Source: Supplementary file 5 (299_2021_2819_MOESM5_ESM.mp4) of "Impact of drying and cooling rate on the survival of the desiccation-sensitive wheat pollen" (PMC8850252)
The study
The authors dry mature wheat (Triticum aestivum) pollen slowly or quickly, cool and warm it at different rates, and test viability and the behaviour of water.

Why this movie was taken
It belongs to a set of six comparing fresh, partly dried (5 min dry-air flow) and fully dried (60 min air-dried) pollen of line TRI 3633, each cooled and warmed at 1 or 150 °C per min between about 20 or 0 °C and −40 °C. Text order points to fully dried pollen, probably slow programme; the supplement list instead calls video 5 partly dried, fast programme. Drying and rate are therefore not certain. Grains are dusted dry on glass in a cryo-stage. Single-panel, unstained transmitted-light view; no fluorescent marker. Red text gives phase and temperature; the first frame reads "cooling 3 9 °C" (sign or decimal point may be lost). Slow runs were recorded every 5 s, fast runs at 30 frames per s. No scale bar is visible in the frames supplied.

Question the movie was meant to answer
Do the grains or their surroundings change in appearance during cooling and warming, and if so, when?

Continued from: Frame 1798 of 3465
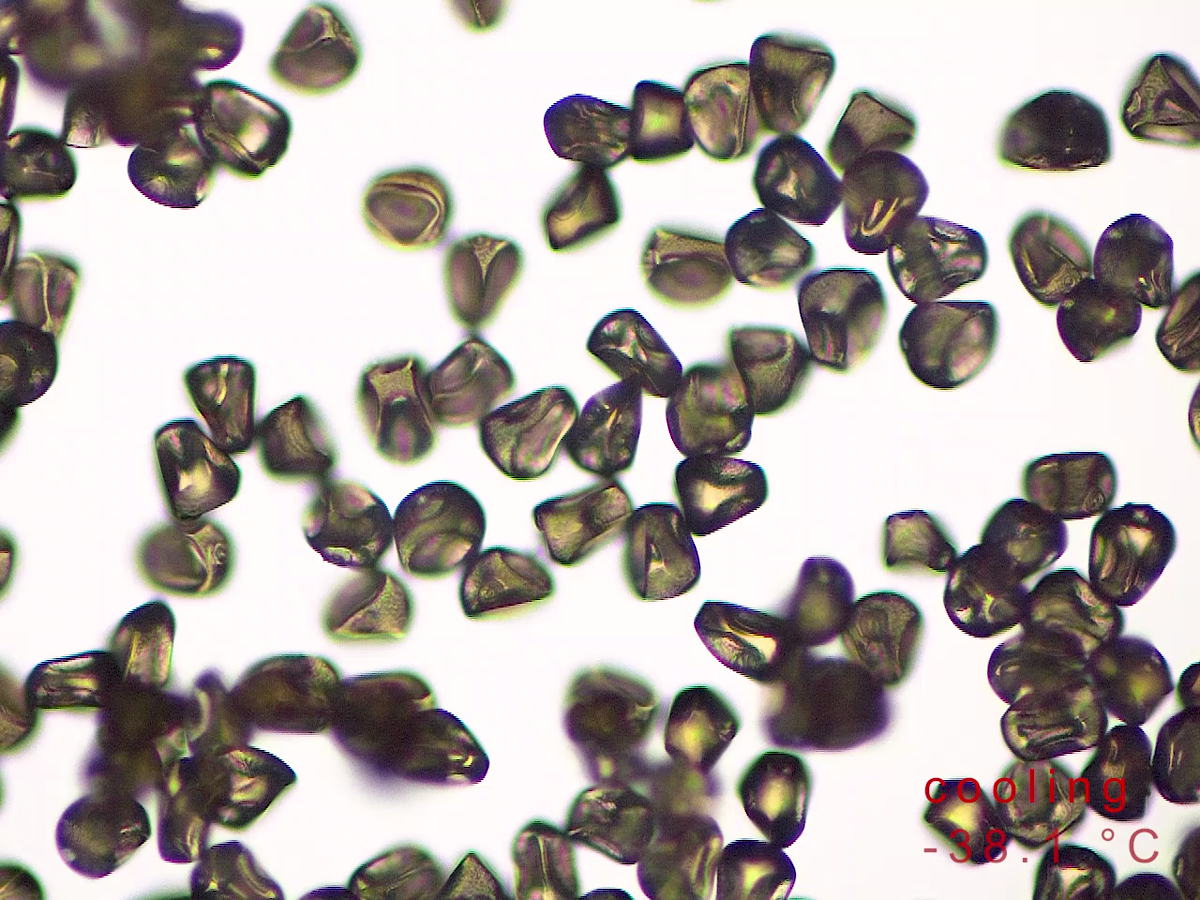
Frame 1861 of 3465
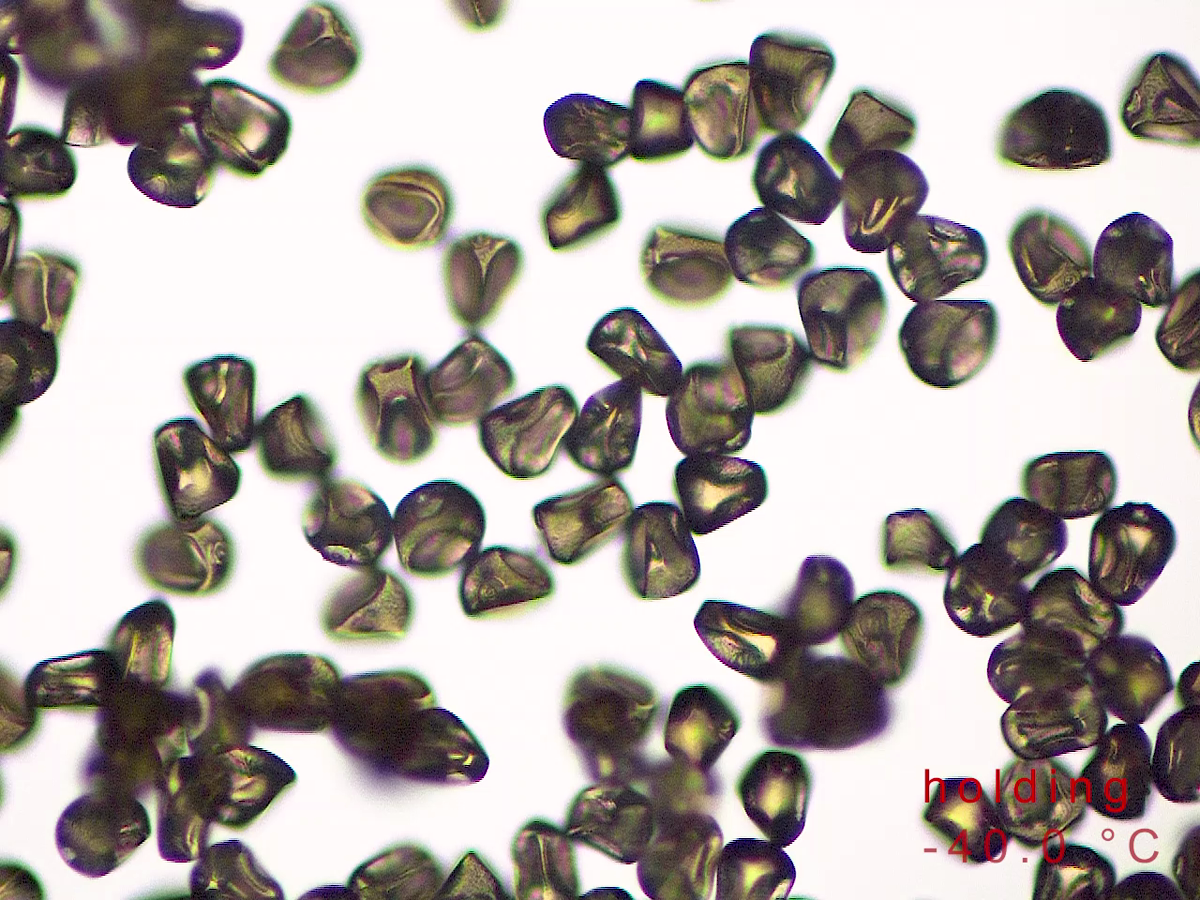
The pollen grains complete the cooling run without any visible freezing, and the label now reads "holding" at −40.0 °C. Through the last two degrees no cell darkens, cracks or shifts its folds, and no frost grows between touching neighbours. Any dilute water pool has been taken past its usual spontaneous freezing range, so the remaining water is most likely bound to starch, proteins and sugars or held in a very viscous cytoplasm. Calorimetry elsewhere detected no freezing in wheat pollen below about 0.28 g water per g dry weight (cited in PMC11174463); these grains have probably been dried below a limit of that kind, though their water content is not measured here.

The hold asks a slightly different question: nucleation also depends on time, so a slow event could still appear at constant temperature. Ice growth would probably be sluggish, though, because water moves poorly through such a concentrated matrix.

No grain in this movie shows what ice looks like, but the companion runs do: wetter grains turn evenly dull and dark, and stay so. Nothing like that has happened here. Survival needs a separate viability test.

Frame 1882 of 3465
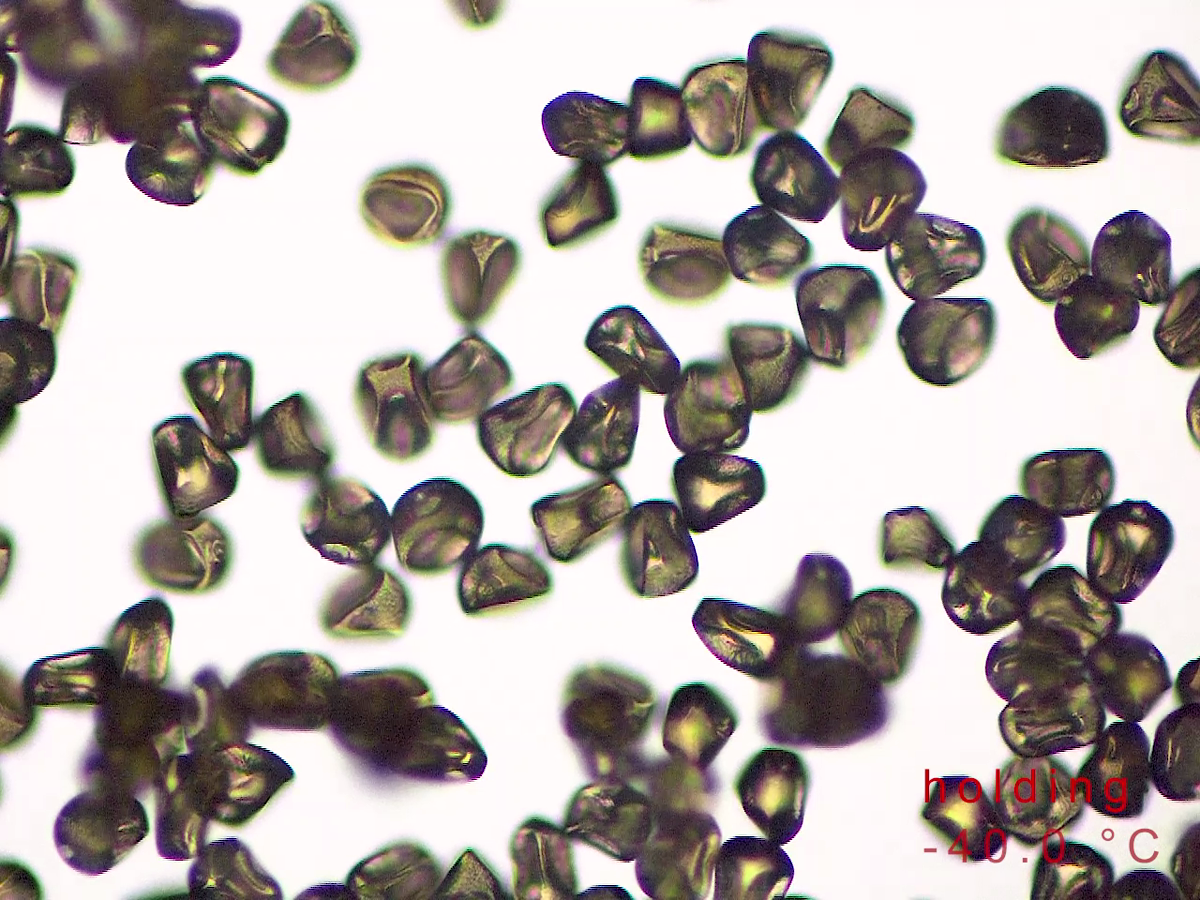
The pollen grains show no visible response to this part of the hold at −40.0 °C. No cell darkens, swells, cracks or alters its folds, touching grains stay as they were, and no frost grows between them. The slight movement is shared by the whole field and so does not come from the cells.

At 1 °C per min, the preceding fall in temperature gives a frame spacing of about 1.9 s, so this interval lasts roughly 40 s. That counts modestly against delayed freezing. In the companion run of briefly dried pollen, grains that had already dulled grew darker still during their hold, probably as ice grew or coarsened within them; nothing comparable happens here. The remaining water is probably too tightly bound or too viscous to build large crystals at this temperature. Warming, when molecules regain mobility, should be the more revealing test.

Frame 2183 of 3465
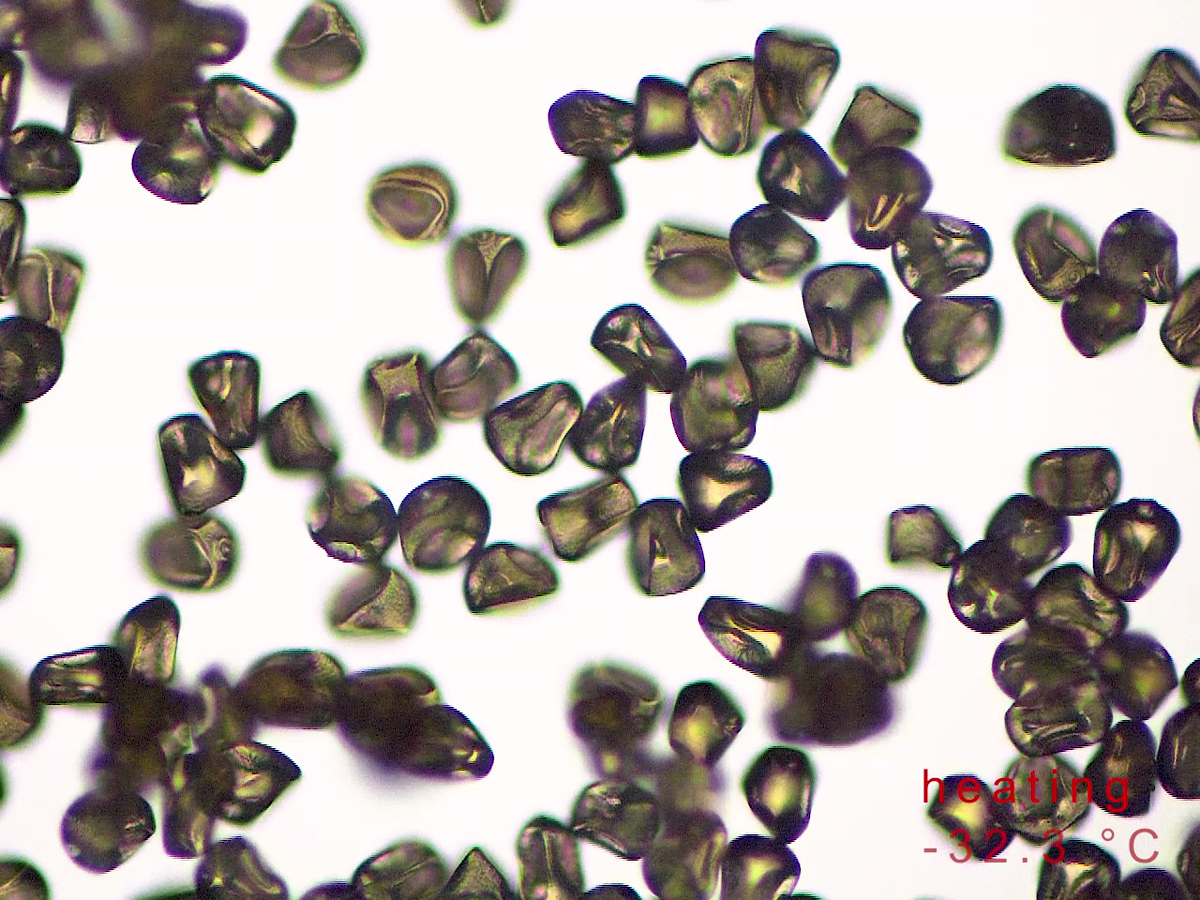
The pollen grains leave the hold and warm to −32.3 °C, nearly 8 min of warming, without visible ice formation or melting. The folds and facets persist, no cell darkens or clears, and no change spreads through the touching chains. The slight movement is shared by the whole field, so it does not come from swelling or wall movement.

Warming tests something that cooling could not. Some materials form ice nuclei near their coldest point but are too viscous for crystals to grow until they soften on rewarming, and existing crystals can merge into larger ones. In the companion slow runs, fresh and briefly dried grains turn much darker in the cold on early warming, probably by such growth. The dried grains stay as clear as before, which adds support for little freezable water, although their cytoplasm may still be too stiff for crystals to grow.

Hidden fine crystals could melt later, because solutes lower their melting point below 0 °C, so clearing at higher temperatures would be informative. Nothing here shows whether the cells survived.

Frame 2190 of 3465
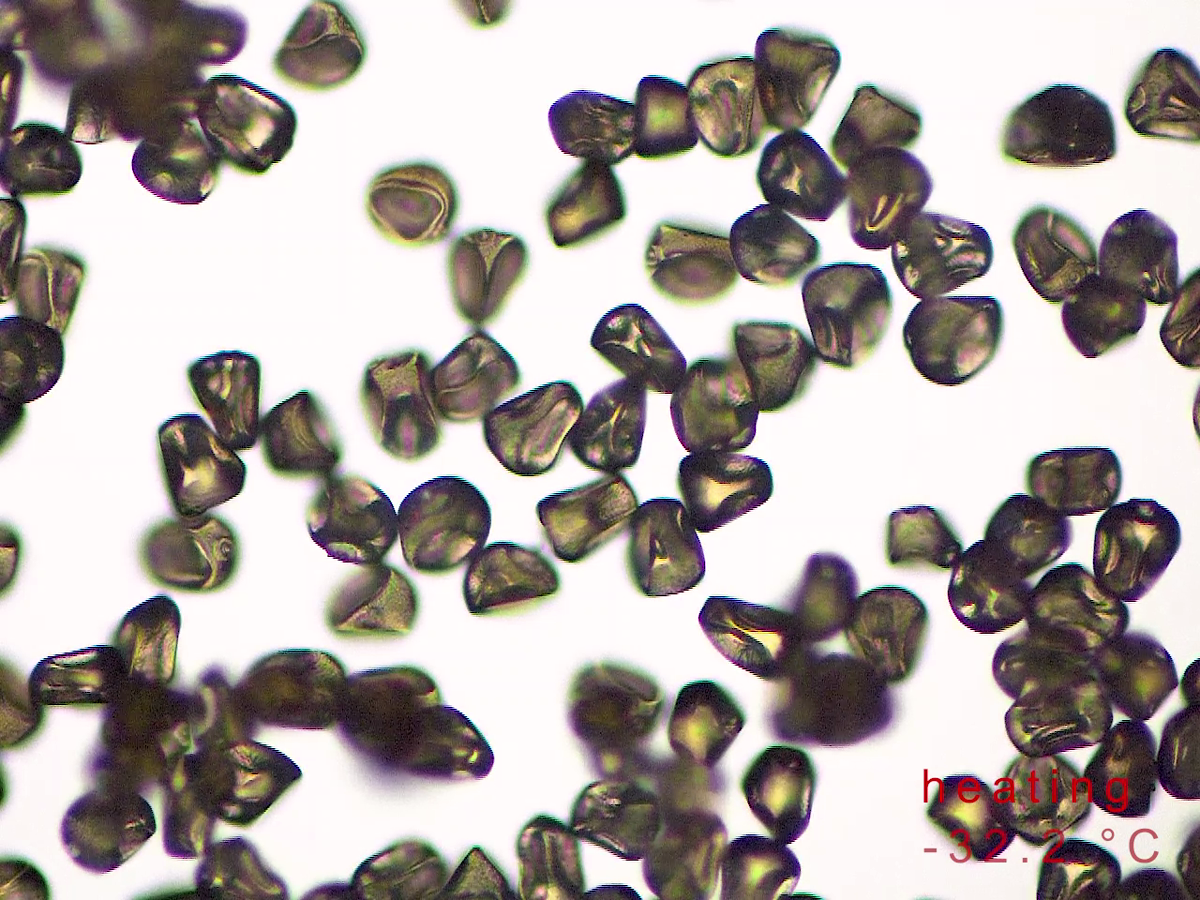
The pollen grains show no biological response as they warm from −32.3 to −32.2 °C. The field is refocused here, so many edges look crisper and some cells slightly larger, but the change comes at once in all the grains and is not swelling. Each cell keeps its facets, including the touching chain in the centre of the field. No grain darkens as new ice might make it, or clears as melting ice might.

This step lasts only about 10 s and hardly changes how mobile the remaining water is, so it adds almost nothing to the test for ice forming on warming. It does show how readily focus alone alters the look of the folds. The cytoplasm is probably still very viscous, and the more informative stretch lies ahead, where softening could allow late crystallization or any hidden fine ice could melt.

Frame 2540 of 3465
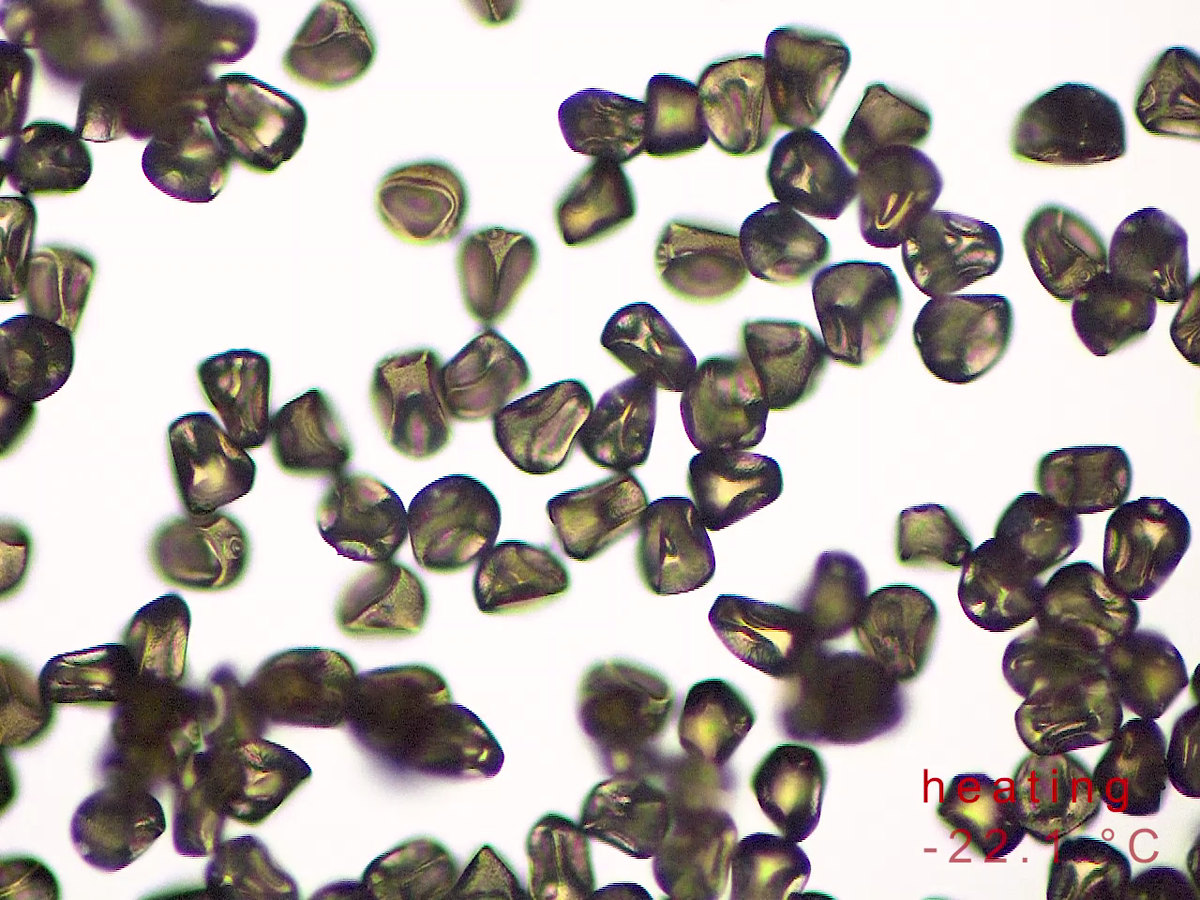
The pollen grains warm from −32.2 to −22.1 °C without visible ice formation or melting. No cell darkens and stays dark, none clears, and the touching chains keep the same folds and facets. The sideways movement is shared by the whole field, so it does not come from the walls or from swelling cells.

Ten degrees of warming should make any unfrozen cytoplasm less viscous, giving ice nuclei left from the cold hold a better chance to grow, and at 1 °C per min the cells spend about 10 min in this range. In the companion run of fresh pollen, the grains become almost opaque by this point. The lack of darkening here therefore adds to the case against much trapped, freezable water. If the cells are very dry, their cytoplasm could still be glassy: dry potato pollen has glass transitions from about −49 to −5 °C (PMC11174463), rising as water is lost. Hidden fine ice could still melt nearer 0 °C, so the rest of the warming matters.

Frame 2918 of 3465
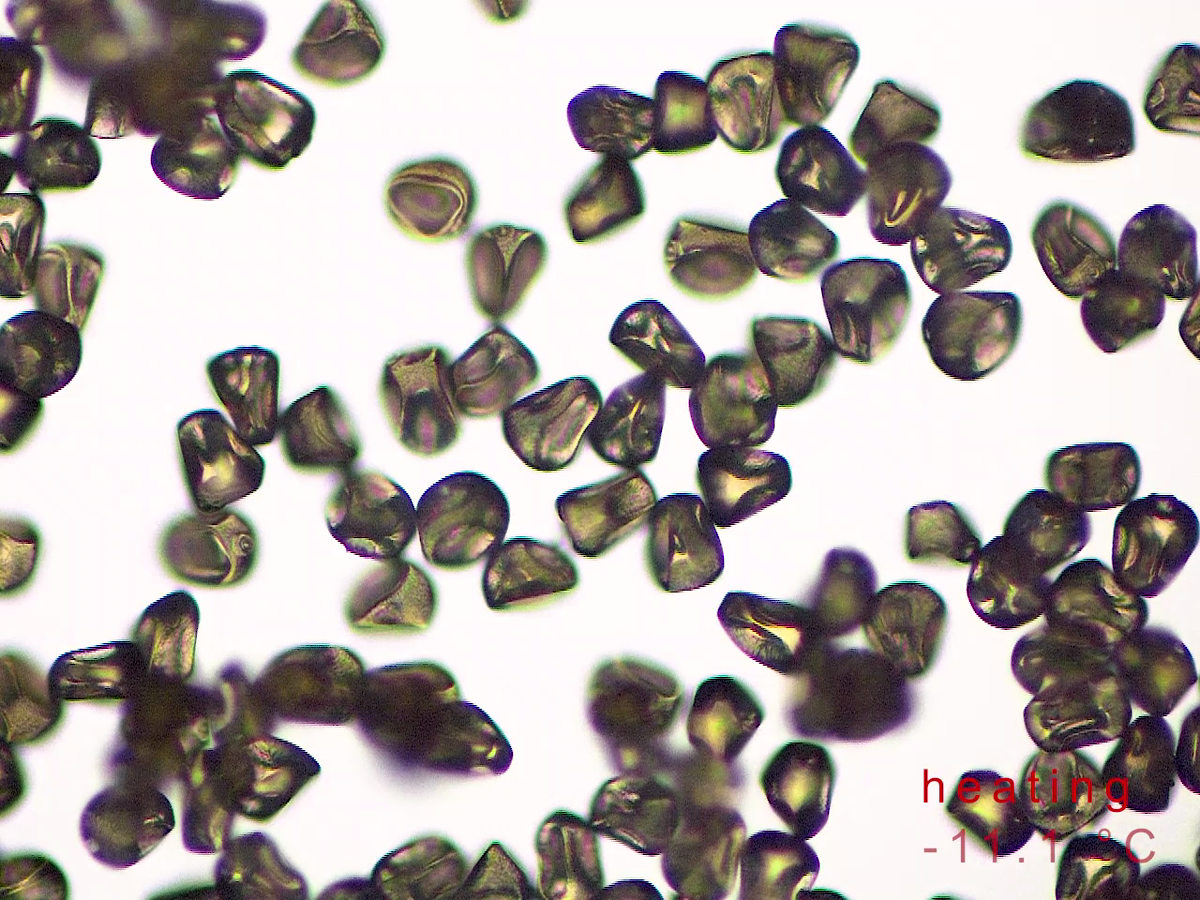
The pollen grains warm from −22.1 to −11.1 °C with no visible late freezing or melting. Each cell keeps its dimples, ridges and internal brightness, including those in the touching chains, and only the whole field moves back and forth.

This range carries weight because fine ice in a solute-rich cytoplasm should melt gradually, well below 0 °C. Any such ice would probably have begun to shrink here, and enough of it should have cleared the cells. The lack of clearing makes a large hidden ice fraction less likely. It cannot exclude small amounts in grains this dark, or ice in a more dilute pool that would melt closer to 0 °C.

Nor do the walls unfold, so the cells show no sign of regaining water. The remaining water probably stays bound or in a viscous concentrate, but membrane integrity and survival cannot be judged from this unchanged look.

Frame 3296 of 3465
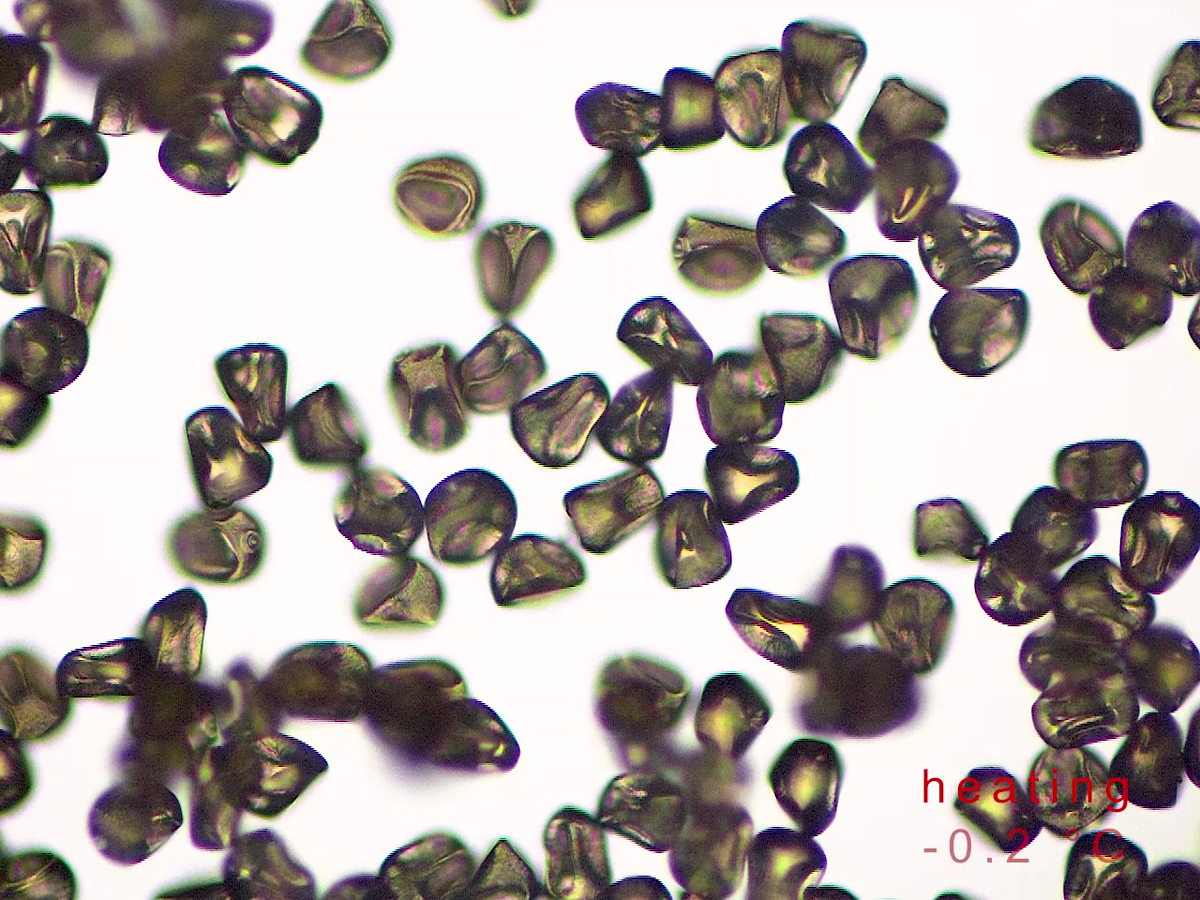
The pollen grains warm from −11.1 to −0.2 °C without visible melting, which nearly completes the test for hidden ice. Dissolved sugars and salts hold the melting point of cytoplasmic ice below that of pure ice, so practically any ice in these cells should have melted by now, including in a fairly dilute pool. Yet no grain clears, suddenly or gradually, and the touching chains keep the same folds and internal brightness; only the whole field shifts.

With no darkening on cooling and no clearing on warming, the grains most likely formed little or no ice, probably because drying left mainly water bound to starch, proteins and sugars or held in a viscous concentrate. Small amounts of ice could still have gone unseen in such dark cells.

The walls remain collapsed, so the cells have not visibly taken up water either. Whether their membranes survived needs rehydration and a viability test.

